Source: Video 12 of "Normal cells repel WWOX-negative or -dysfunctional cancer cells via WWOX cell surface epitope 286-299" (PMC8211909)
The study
The authors compare cells that express functional WWOX, a tumour suppressor protein, with cells that lack WWOX or carry a dysfunctional form. They film how the two kinds of cell behave when they meet, and test what WWOX and its partners do in it.

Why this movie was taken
It is one of a set in which cells in suspension are dropped onto an adherent layer of the other kind. Here the adherent cells are human breast cancer MDA-MB-231 (classed as WWOX-deficient or dysfunctional), transiently transfected with ECFP-IκBα, EGFP-ERK and DsRed-WWOX and cultured 24-48 h. Non-transfected mouse L929S fibroblasts (classed as WWOX-functional) are added from suspension. Grey is the transmitted-light image. Red is the corrected FRET signal (FRETc), which reports the three tagged proteins binding together, with energy passing from ECFP to EGFP to DsRed. Single panel, time-lapse; frame interval not stated, and the small printed clock is hard to read. Scale bar 50 µm.

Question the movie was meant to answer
After the suspended cells are added, does the FRET signal change, when and in which cells, and what happens to the shape and condition of each kind of cell?

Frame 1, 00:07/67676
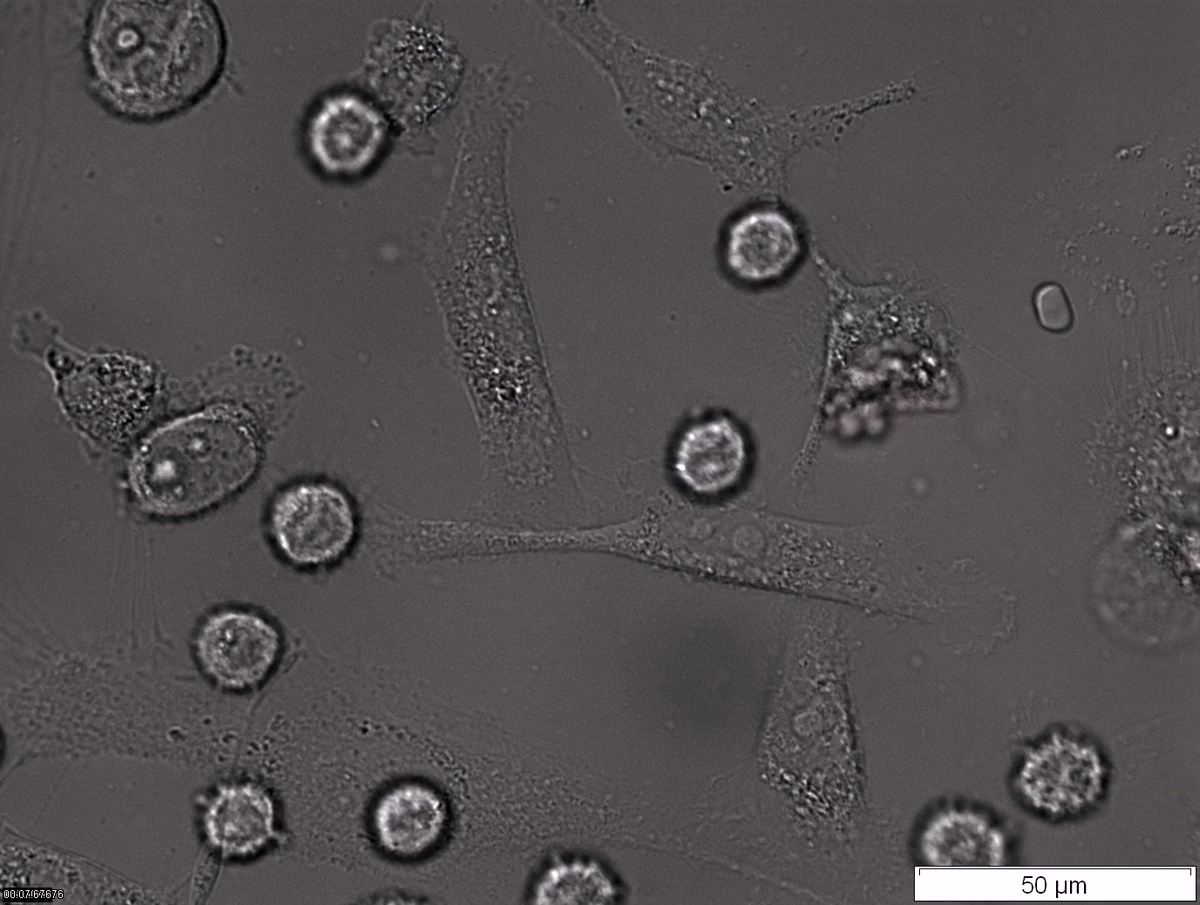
The adherent MDA-MB-231 breast cancer cells lack functional WWOX of their own, and transfection has given some of them tagged WWOX, IκBα and ERK. WWOX is a WW-domain adaptor, IκBα holds NF-κB inactive in the cytoplasm, and ERK carries growth-factor and stress signals; in other work the three have been found in one complex (PMC5864757). FRETc should rise only where all three tags lie within nanometres of each other, so it reports assembly rather than the amount of protein. The experiment asks whether meeting WWOX-functional L929S fibroblasts changes that assembly or the cells' health.

The encounter is just beginning. The L929S cells are probably the refractile spheres about 15 µm across, still round and ruffled or spiky, as expected before integrin adhesions let them spread; several already rest on or beside cancer cells. Most cancer cells are flat and elongated, with thin protrusions and granular cytoplasm, so they look well attached. A few smooth, swollen cells with conspicuous nuclei may already be injured. FRETc looks almost absent, with only a faint trace in a stellate cell beneath or containing a lumpy mass. That does not show that complex is absent: a companion FRETc movie of this study carries a change-over-baseline scale, so signal present from the start may be hidden here. The stellate cell is probably a transfectant, though autofluorescent debris could look similar. Its condition already appears poor, so later damage there cannot automatically be blamed on contact.

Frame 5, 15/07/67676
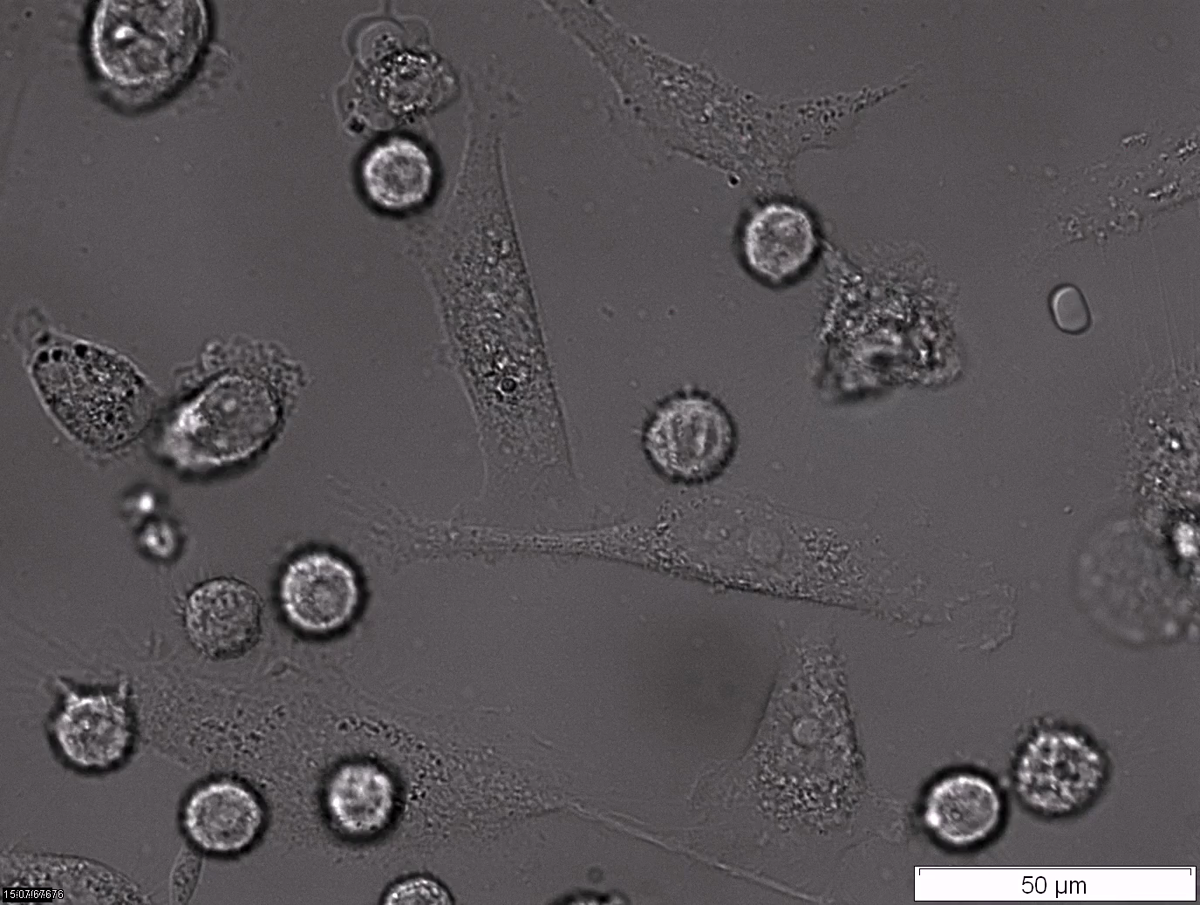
The L929S cells are starting to attach, while the cancer cells respond unevenly. Two fibroblasts have lost much of their refractile halo and carry short peripheral spikes, so they are probably flattening as filopodia and new integrin contacts grip the substrate. Most others remain round, and several have shifted, so their adhesion is still weak.

One cancer cell touching a fibroblast has contracted and put out clear, rounded blebs, which suggests actomyosin pressure pushing membrane off a weakened cortex. That fits early injury, but blebbing can be reversible. A granular cell with no obvious fibroblast contact now contains dark vacuole-like bodies, so contact cannot explain every change. The elongated cancer cells stay spread, and the triangular one has widened its base.

The stellate cell has retracted its lower process and its lumpy mass is no longer distinct. The faint FRETc trace fades as the cell shifts. If the display is scaled to these opening pictures, signal held steadily in place would not show, so neither the trace nor its loss says how much complex the cell holds, and debris autofluorescence is no likelier than before.

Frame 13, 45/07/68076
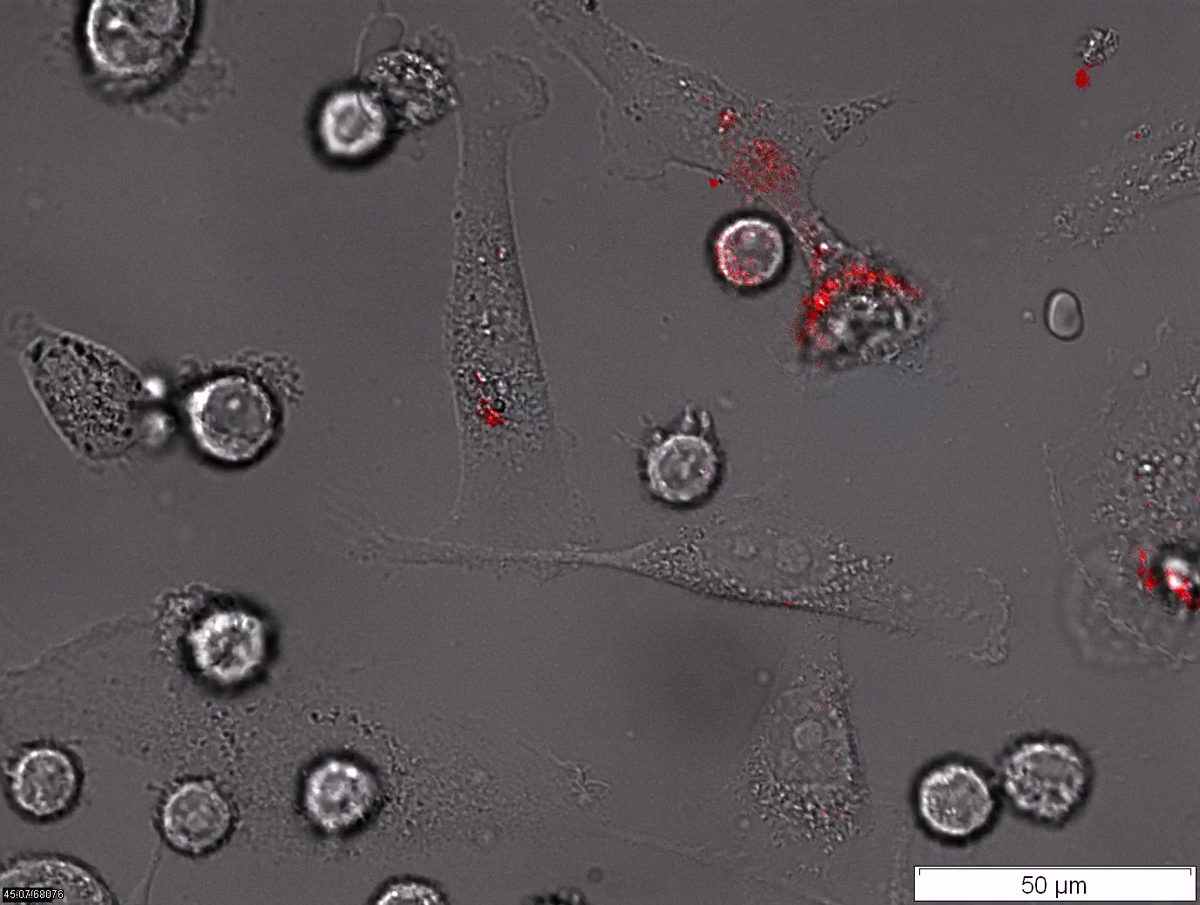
Tagged WWOX–IκBα–ERK complex now becomes visible, but probably did not assemble at this moment. FRETc appears in a single step at the last picture, at once in the stellate, branched, spindle and right-edge cells and on floating debris. The overlay also keeps a faint shadow where the stellate cell sat in the opening pictures, and that cell lights up mainly along the margin beyond the shadow, facing its branched neighbour. The display is therefore probably scaled to those pictures, and this cell held signal from the start. In a companion movie of the reverse arrangement, with WWOX-functional cells transfected, signal also begins at the fourth picture, so contact with fibroblasts cannot be credited. The branched cell also shows an oval, nucleus-sized patch, and the long spindle cell a few puncta.

The adjacent round fibroblast, which carries no tags, is speckled too, so autofluorescence, imperfect correction or movement between channels must contribute.

Injury advances where no FRETc is seen: the swollen oval cell beside the vacuolated one contracts into a refractile sphere with blebs facing its neighbour, as a cell losing adhesion under cortical tension would. The blebbing granular cell also becomes more compact. The branched and spindle cells extend broad lamellipodia and stay attached. The fibroblasts remain mostly round; one slid over a paler cell, and another extended a tuft of protrusions, so the spreading I inferred earlier has not progressed.

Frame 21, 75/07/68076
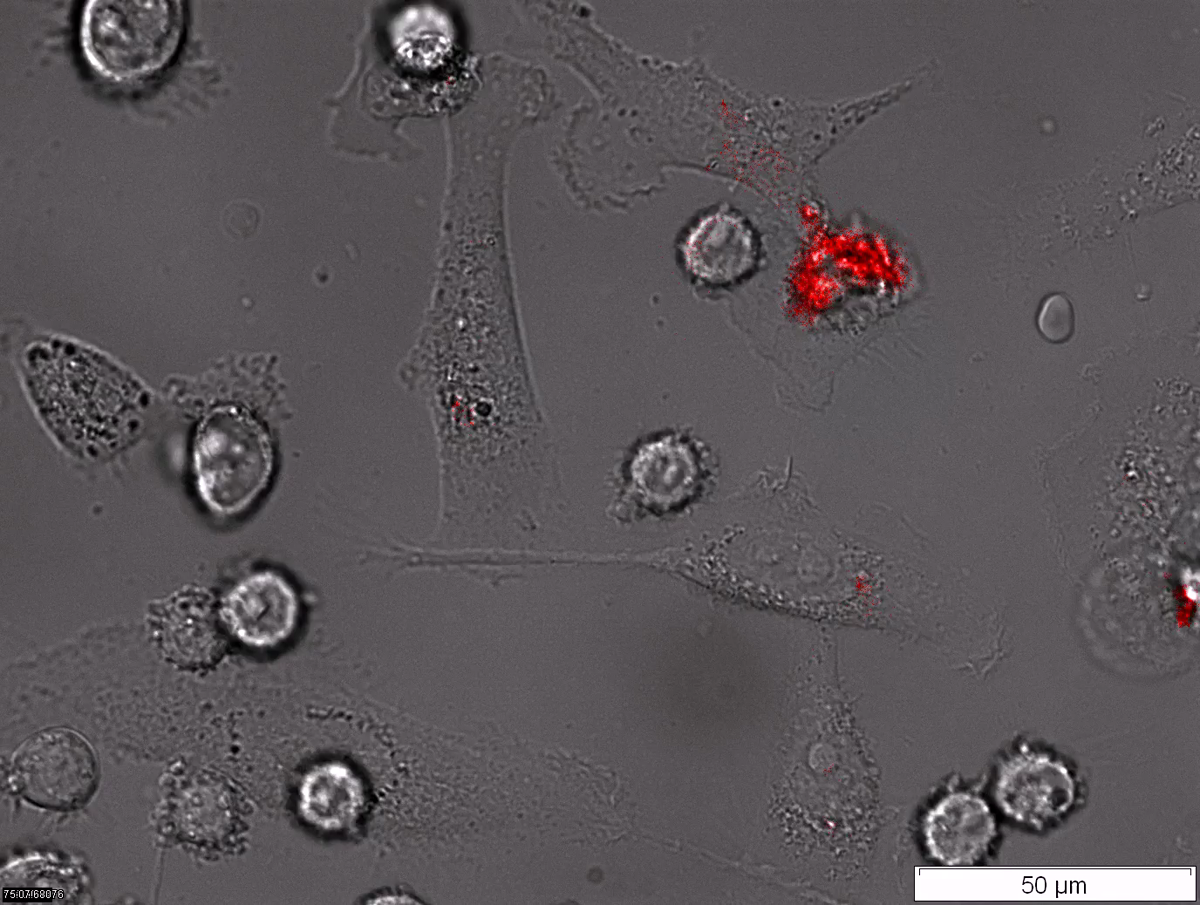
Complex is becoming most visible in one cancer cell, but largely because that cell is moving. In the stellate cell, FRETc fills much of the thick body late in the interval as the body shifts off the shadow of its starting position, so the apparent rise is at least partly an unmasking of complex it already held. A thin lamella pushes out below it. Actin-driven protrusion therefore continues despite the strong signal, so this cell is not simply contracting toward death. A small FRETc patch also appears in the horizontal cell, where no starting shadow lies, so that may be new assembly.

The branched cell's nuclear-sized patch and the spindle cell's puncta fade, and puncta in the triangular cell come and go, so I no longer read a stable nuclear build-up. The first two lie over their own starting sites, where baseline correction could hide complex. The neighbouring fibroblast also loses most of its speckle.

The branched cell advances a broad ruffled lamella, and the horizontal cell withdraws its far lamella while protruding near a fibroblast, probably repolarizing. The blebs beside the dark granular cell largely disappear, but it stays vacuolated.

Fibroblast attachment is progressing after all: several lose their halo and flatten or ruffle. One beside the large flat cancer cell turns smooth and pale, which could instead be swelling.

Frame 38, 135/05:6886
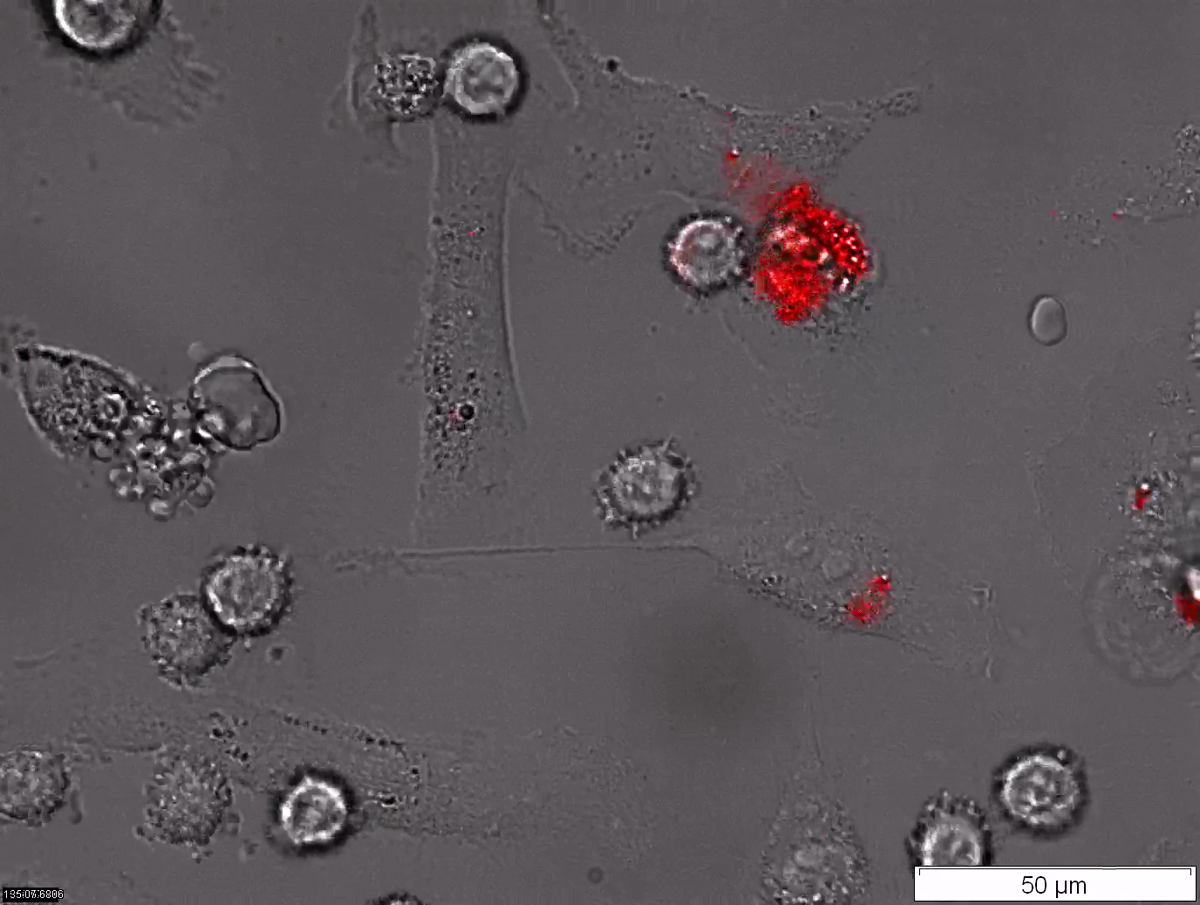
Injury and complex assembly are now advancing in different cells. Late in the interval, the vacuolated cell and its oval neighbour change abruptly: clear blebs crowd between them, while the oval cell loses its refractile interior and becomes a thin-walled, nearly empty-looking sac. Cortical failure followed by swelling or lysis is likely, although I cannot assign every bleb to one cell or call this apoptosis. Neither shows FRETc, so this damage is not coupled to detectable complex.

The stellate cell's FRETc contracts, then expands across its body and toward the branched cell as it retracts its lower lamella and meets the adjacent fibroblast. Assembly was already strong before this close apposition, which may sustain it but did not start it. The horizontal cell's patch also returns stronger after vanishing; because signals dipped together, part of the fluctuation is probably focus or correction.

The smooth, pale fibroblast becomes ruffled again, arguing against irreversible swelling. Most others remain round.

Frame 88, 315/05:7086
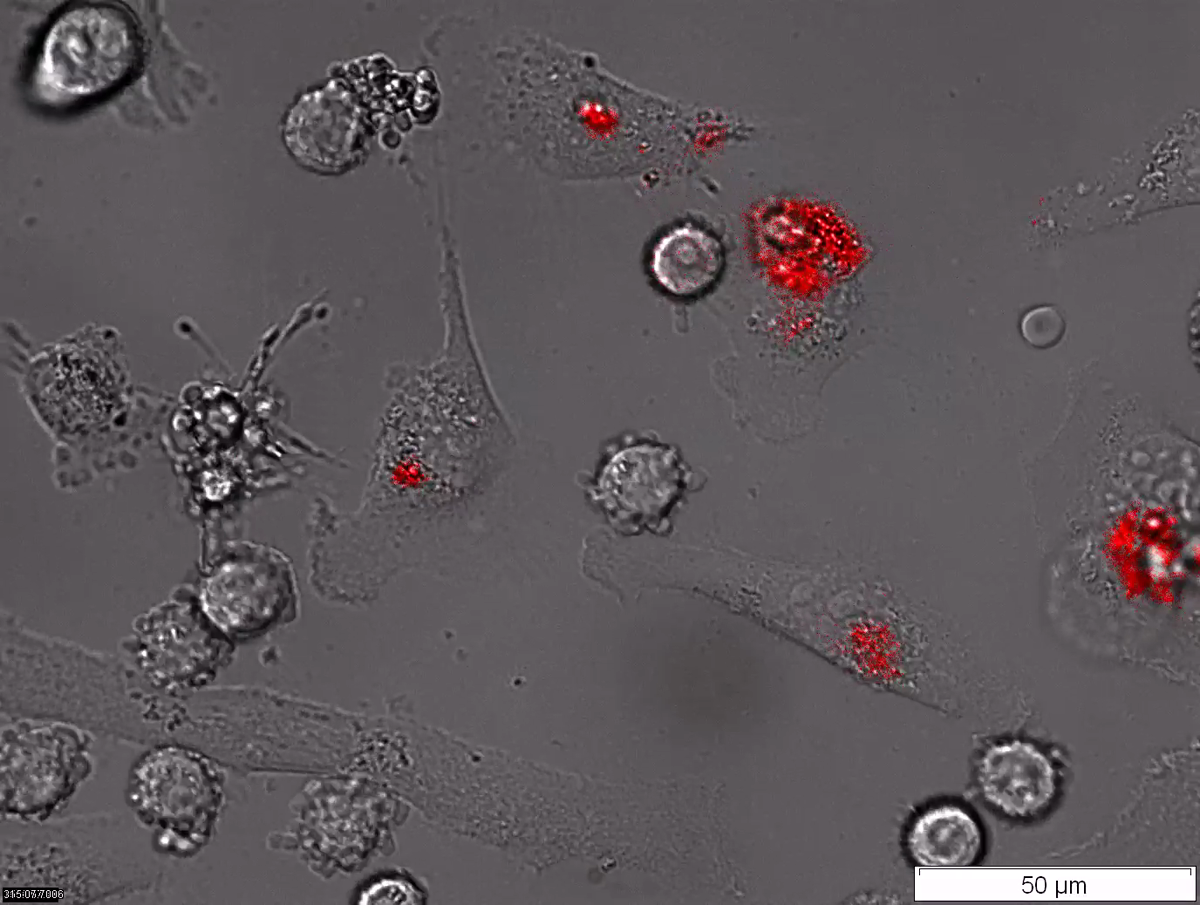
Complex stays in the cancer cells that already showed it, and these remain mobile while others die. FRETc persists and strengthens beside the nucleus in the horizontal cell, the clearest candidate for real assembly. At the right edge it enlarges around a refractile mass, but that mass is also moving into view and was positive earlier, so its growth is not proof of assembly. Compact spots show in the branched cell, where one appears abruptly on refractile granules, and late in the spindle cell. Such clustering could be complex on perinuclear organelles, but vesicle autofluorescence remains possible. The spindle cell needs no visible fibroblast contact at its body.

The branched cell pulls free of the stellate cell, leaving signal at the broken bridge. The spindle cell draws its rear into a thin tail and spreads a new front, as migrating cells do, and the stellate cell re-extends its lamella.

I must correct the lysis reading: the swollen oval cell collapses early into a blebbed body that then grows long beaded spikes. These resemble the beaded protrusions of apoptotic monocytes, which that study did not find in the epithelial cells it tested (PMC4490561), so apoptotic disassembly is likely but not proven. Its vacuolated neighbour stays whole. Later, the dark granular cell beside a fibroblast also breaks into blebs. Neither dying cell shows consistent FRETc. More fibroblasts lose their halo, but remain round and knobby.

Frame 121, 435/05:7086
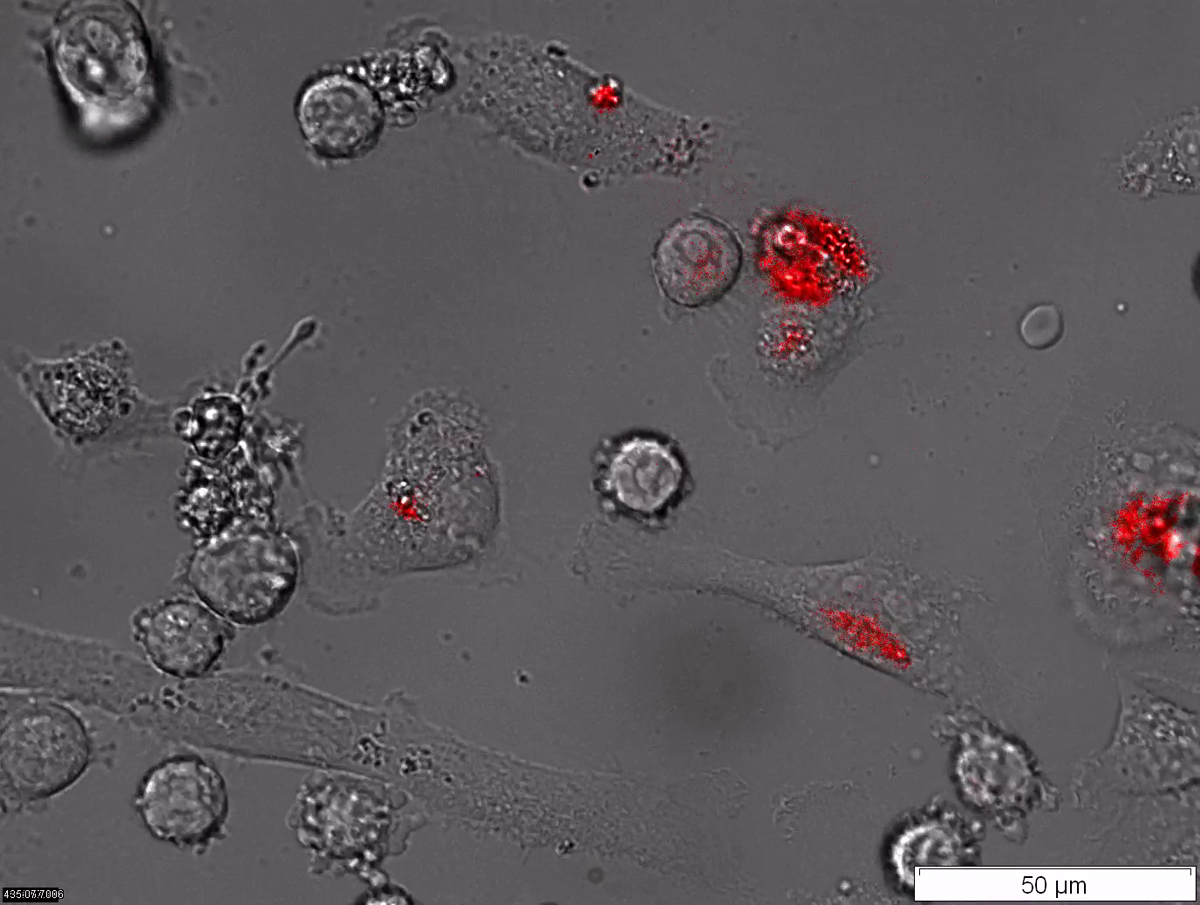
Complex stays in the same cancer cells, with no consistent rise, while cell movement continues. The spindle cell snaps in its long tail early, as expected when rear adhesions release under actomyosin tension, then rounds its body while keeping a lamella. A second FRETc patch appears there during this recoil but fades, perhaps because the cell thickened. The horizontal cell's patch stretches alongside its nuclei-like bodies, still consistent with perinuclear complex.

Specificity remains doubtful. The untransfected fibroblast beside the stellate cell loses its halo yet keeps faint speckle, and the branched cell's signal shrinks onto a refractile granule, favouring a vesicle or autofluorescence there.

The collapsed dead cell withdraws or sheds most of its beaded spikes and packs against a fibroblast, without visible engulfment. That fibroblast loses its halo and widens from about 15 to 19 µm, so it is probably beginning to spread. The vacuolated neighbour of the dead cell contracts but stays attached; neither of these two shows FRETc. Other fibroblasts become smoother yet still do not spread, so lost ruffles or halo do not by themselves mean progressing adhesion, as I earlier assumed.

